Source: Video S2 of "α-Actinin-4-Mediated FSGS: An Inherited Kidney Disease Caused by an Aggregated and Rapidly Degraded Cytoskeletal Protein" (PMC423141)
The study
Point mutations in ACTN4, the gene for the actin cross-linking protein α-actinin-4, are linked to a human kidney disease, focal segmental glomerulosclerosis. The authors study what these mutations do to the protein, using biochemical assays, cultured cells and mutant mice.

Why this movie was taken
It is one of three matching movies (S1 wild type, S2 K228E, S3 T232I) of living cells expressing GFP-tagged α-actinin-4. Plasmid DNA encoding the K228E mutant GFP fusion was injected into nuclei of differentiated, conditionally immortalized mouse podocytes kept at 37°C. Imaging began some hours after injection (2–4 h in the figure legend; the text reports signal at 4–6 h). Single panel, greyscale, widefield fluorescence from a cooled CCD camera: bright means GFP–α-actinin-4. No other marker is shown. 36 frames; images for the related figure were taken 1 min apart, but the interval of this movie is not stated. No clock or scale bar.

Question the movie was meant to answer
Where in the cell is K228E α-actinin-4, and how much does its distribution change over time, for comparison with the wild-type protein?

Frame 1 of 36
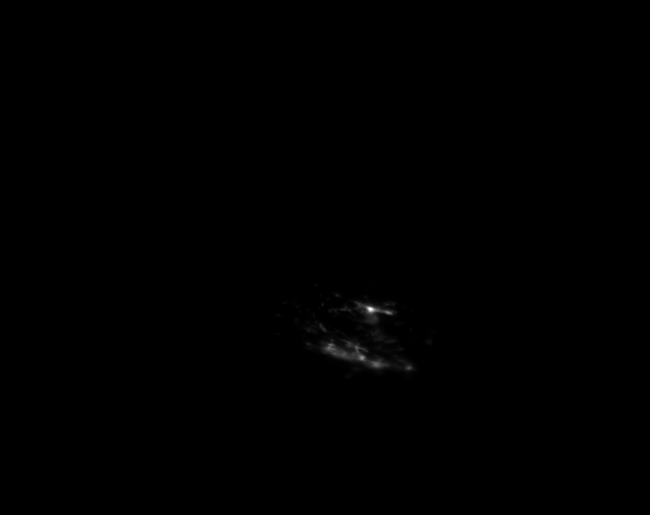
The cell is a cultured podocyte, the kidney epithelial cell whose interdigitating foot processes wrap glomerular capillaries and help form the filtration barrier. Its shape depends on actin, which α-actinin-4 cross-links: two antiparallel subunits form a rod with an actin-binding domain at each end. In other work, wild-type cross-links bind and release quickly, so bundles hold under load yet can be remodelled, while K228E, in the actin-binding domain, binds filaments more tightly. The movie asks where the mutant protein sits and whether it redistributes.

A few hours after injection, the podocyte has already gathered much of its visible K228E α-actinin-4 into uneven deposits. The most intense is a compact clump continuous with a tapering strand that ends in a second thickening. Across the cell, a broad band, probably along one margin, carries several foci and joins a forked strand, as expected if the mutant cross-links actin into thick bundles and knots. Between them the signal is weak, so the freely diffusing pool is probably small, although dim protein may fall below the display range. Actin itself is unlabelled, so protein aggregates only partly tied to filaments, or cell thickness, could also contribute. One frame cannot show whether these deposits exchange or move.

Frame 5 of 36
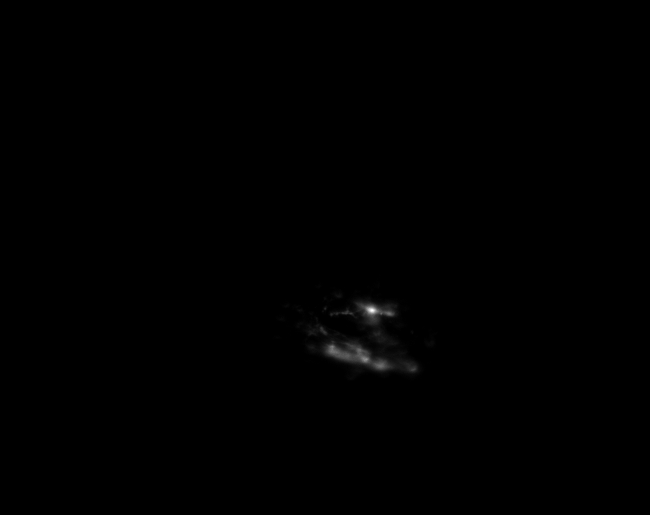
The podocyte keeps its K228E α-actinin-4 in the same deposits over these five frames: the intense clump, its second thickening and the foci along the marginal band all persist in the same order, with no visible dispersal or new assembly. That persistence fits stable cross-linked actin or aggregates, though a deposit can keep its shape while its molecules exchange, so it does not measure binding time.

The forked strand and band progressively soften while a beaded strand beside the clump becomes crisper, so a shift in focal plane probably explains much of the apparent change; neither bundle breakdown nor protein gain in the brighter band can be inferred. The beaded strand suggests mutant protein clustered at intervals along a thin bundle, probably at a different height.

The deposits also move slowly and unequally: the marginal foci shift along the band more than the clump does, and the beaded strand moves toward the band. The cell may be deforming gently, carrying its deposits with it, although stage drift and defocus could contribute.

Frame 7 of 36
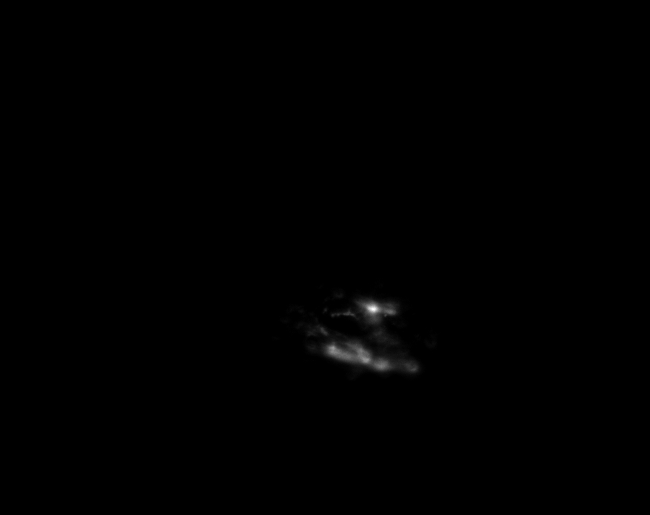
The podocyte still holds its K228E α-actinin-4 in the same deposits, but one small part now moves on its own. A punctum on the strand between the intense clump and its second thickening first shifts with the clump. By frame 7 it has moved abruptly farther, sideways and off the strand axis toward the marginal band, as the thickening shifts the opposite way. It may be a small actin-linked aggregate or a vesicle-associated spot released from, or merely overlying, the strand, pulled by myosin or carried by local flow. Without an actin or membrane marker, these cannot be separated.

The clump edges away from the marginal band while the beaded strand shifts slightly toward it. Uniform stage drift cannot produce these opposing displacements, which supports gentle deformation of the cell, probably from contractile tension.

Fine fibres fanning from the clump toward the beaded strand blur out as the clump broadens, so defocus is likelier than fibre disassembly.

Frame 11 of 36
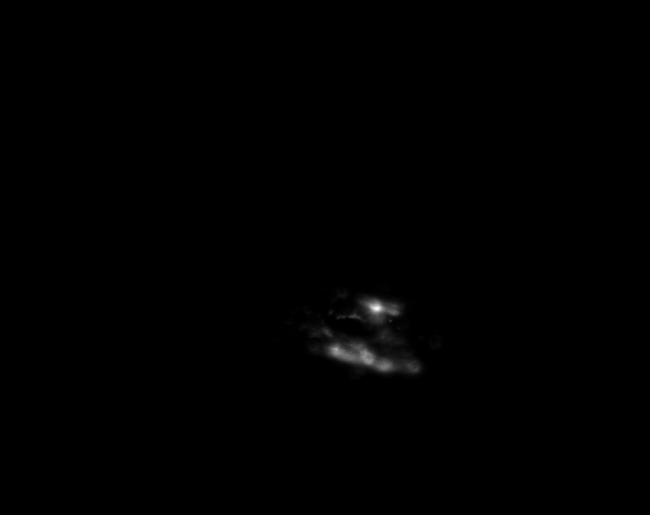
The podocyte keeps its main K228E α-actinin-4 deposits while the small punctum separates clearly from the strand beside the clump. Rather than jumping again, it advances in every frame toward the marginal band and remains compact. It does not travel wholly alone: the beaded strand and a small spot near it, also sharp while the clump is blurred and so probably at the same height, move toward the band too, accounting for about half of the punctum's approach relative to the clump. The punctum may therefore overlie the strand in a layer sliding across the clump, with extra movement of its own, as a small actin aggregate or vesicle-associated spot. This says nothing about molecular exchange in the large deposits.

Most deposits also shift the same way along the band's axis. A faint spot beyond the cell's trailing flank does not follow and edges slightly the opposite way, so stage drift alone cannot explain this; the cell body is probably moving or contracting toward one end. The clump edges slightly away from the band while the strand keeps its length and bent outline, so the bundle appears carried rather than shortened. Its softening beads and the broader clump fit defocus better than protein loss.

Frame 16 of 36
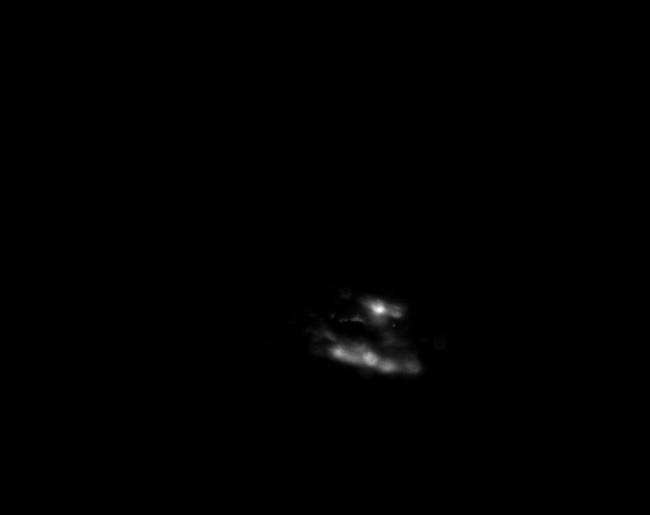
The podocyte continues to hold its K228E α-actinin-4 in the same deposits, most of which travel together along the marginal band, while deformation within the cell slows in part. The beaded strand moves toward the band relative to the clump until about frame 14, then nearly stops, its outline preserved. Cross-linked bundles reaching a balance between pull and resistance would behave this way, though tension is not measured.

The band's far-end focus stays almost in place as its neighbour closes in, and the faint spot beyond the opposite flank moves outward, against the clump. Stage drift alone cannot produce both; a cell body moving between more firmly attached ends is possible, though these outer features are blurred or faint, so their positions are less certain.

The punctum keeps advancing toward the band until frame 15, roughly half of its approach shared with the beaded strand, and then pauses, still compact and reaching no other deposit. Faint fibres are again traceable between clump and strand, supporting the earlier view that they were defocused rather than disassembled.

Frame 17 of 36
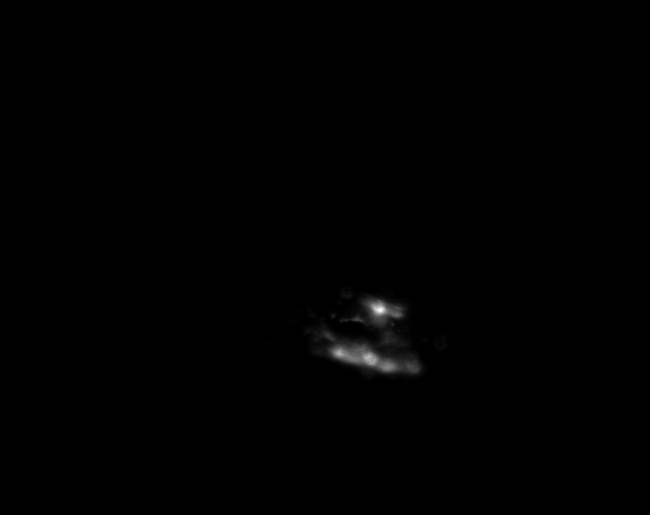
The podocyte leaves its large K228E α-actinin-4 deposits where they were, while the small punctum, after pausing, reverses. It steps back from the marginal band and sideways toward the clump, against the slight opposite shift of the clump and its thickening, so shared drift cannot account for it. It remains compact but looks dimmer, perhaps because it has moved slightly out of focus.

A reversal weakens the idea of one steady pull by myosin or cortical flow. A loosely tethered actin aggregate recoiling or jostled by its surroundings would fit, as would a vesicle-associated spot switching direction; one step cannot decide between them.

The clump, beaded strand and marginal foci otherwise keep their arrangement, with no visible growth, dispersal or merging. The contrast between one mobile particle and these persistent deposits suggests the latter are held in a larger, mechanically linked structure, probably cross-linked actin, although molecules within them could still be exchanging unseen.

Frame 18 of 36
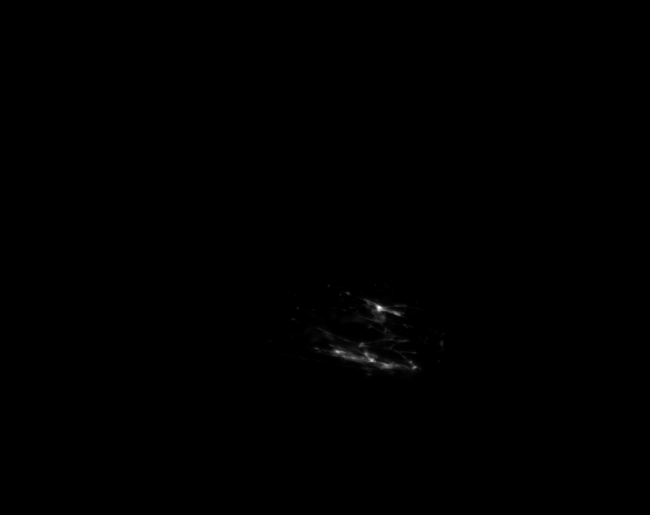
The podocyte's K228E α-actinin-4 is now revealed as a connected network of fine fibres and bright nodes. The whole field sharpens in one step while the main foci stay nearly in place, so this is a return to focus, not sudden assembly. The marginal band resolves into roughly parallel strands, probably actin bundles, with foci along them and a thin, faint fibre outside it. The clump is a compact node from which tapering bundles extend, one ending in the second thickening. Thinner branched strands and small nodes link the two regions, skirting a dark oval that may be the nucleus. In rat glomerular epithelial cells the equivalent mutant, unlike wild-type protein, was not found in the nucleus (PMC3144672), which would fit a dark nucleus here, though dim signal is cut off.

Much of the earlier band's width was blur, but its compression was real: between the sharp views of frames 1 and 18, the middle and far-end foci have drawn about a tenth closer. The beaded strand persists as a faint haze in the same place, confirming that it lies at another height. The punctum is lost and need not have dissolved. The network supports mutant protein decorating linked actin bundles as well as forming dense, aggregate-like deposits, though actin remains unlabelled.

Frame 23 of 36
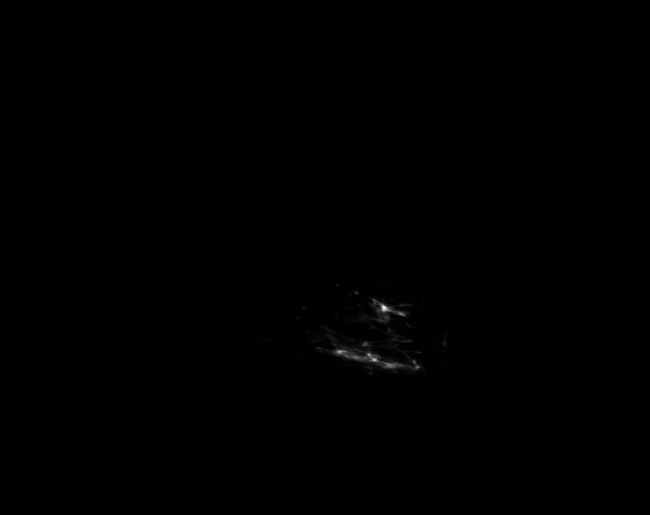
The podocyte is now visibly deforming its K228E α-actinin-4 network without dismantling it. On the side of the clump away from the thickening, the tapered end of the bundle and a small spot beyond it draw toward the clump, cutting the spot-to-clump distance by about 8%, nearly all in the last two frames. Tiny spots just beyond that tip jump inward with it, so the outer flank is retracting as well as the bundle. The clump and thickening move together, keeping their spacing nearly constant.

Myosin pulling along this bundle, or its outer attachment yielding while the clump stays linked to the rest, would fit. Stage drift does not explain the motion: the thin fibre outside the marginal band stays put while the clump advances, and the marginal foci move only about half as far as the clump. The cell body is therefore moving, with its tip-side flank retracting fastest and the linking network sheared. Because the network stays largely in focus, this strengthens the case for real deformation.

The branched strands and main nodes persist and none visibly disperses, so redistribution here is mainly mechanical, with mutant protein carried on linked, probably actin-based, structures. Exchange of individual molecules remains untested.

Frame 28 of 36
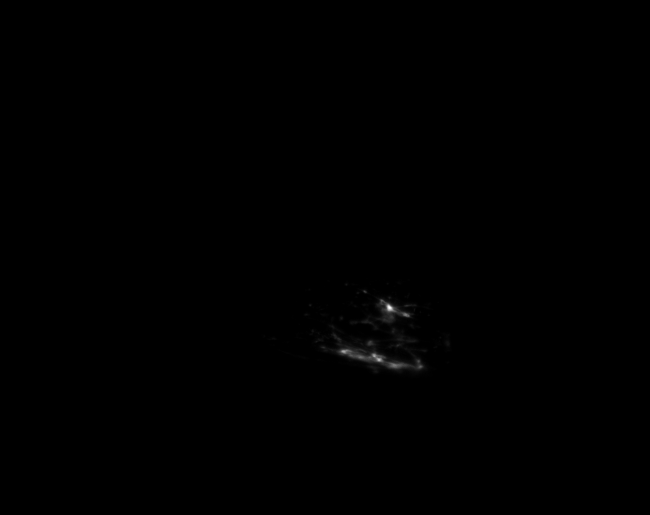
The podocyte keeps drawing in its K228E α-actinin-4 bundle on the side of the clump away from the thickening. The tapered end and the small spot beyond it travel together at nearly fixed spacing, while both close gradually on the clump. Shortening is therefore concentrated next to the clump, with the outer bundle apparently reeled in as one piece. Isolated spots farther out on this flank also gain on the clump, so the retraction is wider than the bundle. Myosin sliding filaments near the node would fit, as would a yielding outer attachment with slack taken up there. The clump-to-thickening span keeps its length and pivots a few degrees toward the margin, so shortening is one-sided.

The fine network between clump and margin fades from about frame 25 as focus shifts, so it has probably not come apart. An arched strand emerges meanwhile beside the dark oval, exactly where the earlier beaded strand had remained as haze, so that strand had only left focus.

The clump and marginal foci keep moving the same way while the thin fibre outside the band stays in place, so the cell body itself is shifting. They persist without visible dispersal or merging: mutant protein is still being carried with its structures rather than visibly redistributed among them.

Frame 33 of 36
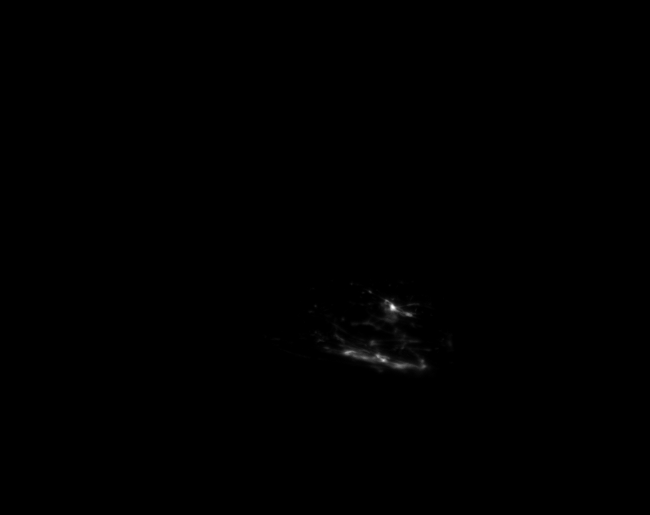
The podocyte continues to draw in the K228E α-actinin-4 bundle beside its clump. The tapered end and outer spot again move together, closing steadily on the clump, and the small isolated spots farther out keep shifting inward with them, faster than the clump. Contraction confined to the bundle would not readily move them, so retraction or inward cortical flow on that flank is likelier; tilt alone explains it less well. The thin fibre outside the margin stays nearly still, so these are movements within the cell rather than of the stage.

The marginal foci now travel slightly farther than the clump, so the margin has begun to catch up and the earlier shear is easing. The arched strand beside the dark oval and a faint spot near it lag behind both. If the oval is the nucleus, these may be structures held more firmly around it, or lying at another height.

At the margin, the focus nearest the retracting flank changes from a compact spot to an elongated arch, probably the bundle bending or coming into focus. No major deposit disperses or merges: mutant protein is still moving with its structures, though molecular exchange would be invisible here.

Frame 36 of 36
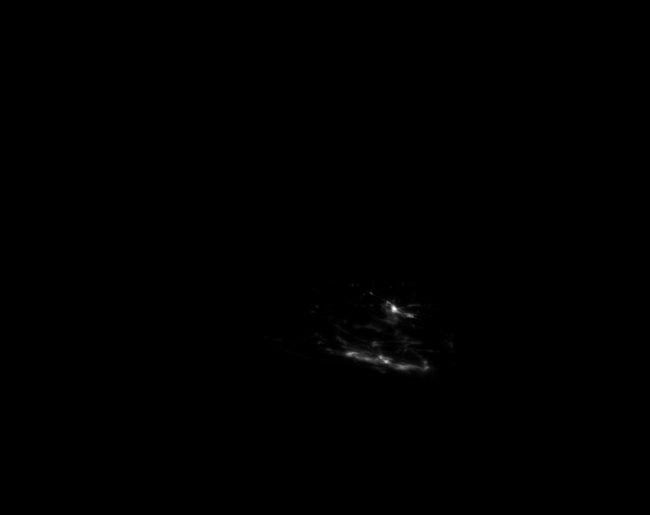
The podocyte stops visibly reeling in the K228E α-actinin-4 bundle beside its clump: the tapered end, outer spot and clump now move together at unchanged spacing, and the isolated spots farther out no longer gain on the clump. The retraction or inward flow proposed earlier has therefore at least paused, perhaps because pull and resistance have balanced.

Motion is now greatest at the margin, where all three marginal foci slide along the band together, nearly twice as far as the clump. Since frame 18 the middle focus and the clump have now travelled almost the same distance, so the shear that built up when the clump led has relaxed, as a linked but deformable network would allow. The arched strand also moves toward the margin relative to the clump. It fades as nearby fine fibres sharpen, more likely a focus change than disassembly.

Across the movie, the major deposits persist while being carried and strained, consistent with long-lived, cross-linked actin structures. Tight K228E binding could promote this, but the movie measures neither molecular exchange nor the difference from wild type.

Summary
Α-Actinin-4 cross-links actin, so where it gathers shows where filaments are bundled. In this podocyte the K228E mutant already sits in dense deposits at frame 1: an intense clump, a thickening joined to it by a strand, and foci along a probable cell margin. These persist through frame 36. Frames 5–17 are mostly defocused; frame 18 restores a network of fine fibres and nodes, probably actin bundles.

One small punctum, probably at another height, separates from the clump's strand by frame 7, advances until frame 15 and reverses at frame 17; about half of its approach to the margin after frame 7 is shared with a beaded strand. The bundle beside the clump shortens by about a fifth over frames 18–33 as that flank retracts, then pauses by frame 36. The middle and far-end marginal foci also draw closer, mostly before frame 18. Stage drift does not explain the main travel: from frame 18 the clump and margin advance together overall while a thin outer fibre stays in place, and in frames 1–17 a faint peripheral spot moves the opposite way. The cell body is therefore moving or contracting, carrying its mutant protein with its structures. The frame interval is unstated, so durations and speeds are unknown.

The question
K228E α-actinin-4 is concentrated in a few bright clumps and in the linked fibres between them and along the margin, with little visible diffuse signal, although each frame is scaled to its brightest point and dim signal is cut off (frames 1, 28 and 36). Its distribution changes little: the major deposits neither disperse, merge nor newly form, although they shift and deform. The punctum (frames 7–17) is the main exception.

For this one cell, the movie answers location and large-scale persistence clearly. In the companion wild-type movie, much more of the signal is diffuse across the cell body, and small foci and marginal ruffles rearrange within about eight frames, more than the K228E pattern does over the same number. This fits a less dynamic mutant, but one cell each, different focus and unstated intervals make the comparison only suggestive. In the T232I movie the pattern is also persistent. Defocus (frames 11 and 17) prevents judging small intensity changes, and stable deposits do not exclude rapid molecular exchange.

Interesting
1. The bundle shortens on one side of the clump while the clump-to-thickening span changes much less, and outlying spots on that flank move inward too. The clump may be a contractile or anchoring node, or the flank may be losing its attachment. Shortening is fairly certain, its cause is not. Image actin and myosin in three dimensions, inhibit myosin, or cut the bundle with a laser and measure recoil.

2. A beaded strand beside the dark oval moves toward the marginal band, relative to the clump, between frames 1 and 17. It remains as haze at frame 18 and returns as the arched strand, closer still to the band by frame 36. It may be an actin bundle sliding over the nucleus. The displacement and identity are fairly certain; the nucleus is less so. Use nuclear and actin labels with z-stacks.

3. The compact punctum advances, pauses and reverses. It could be a tethered actin aggregate or a vesicle-associated spot, partly carried by the layer that holds the beaded strand. The reversal is its own, the identity unknown. Co-image actin, membranes and microtubules, then depolymerise each filament system separately.

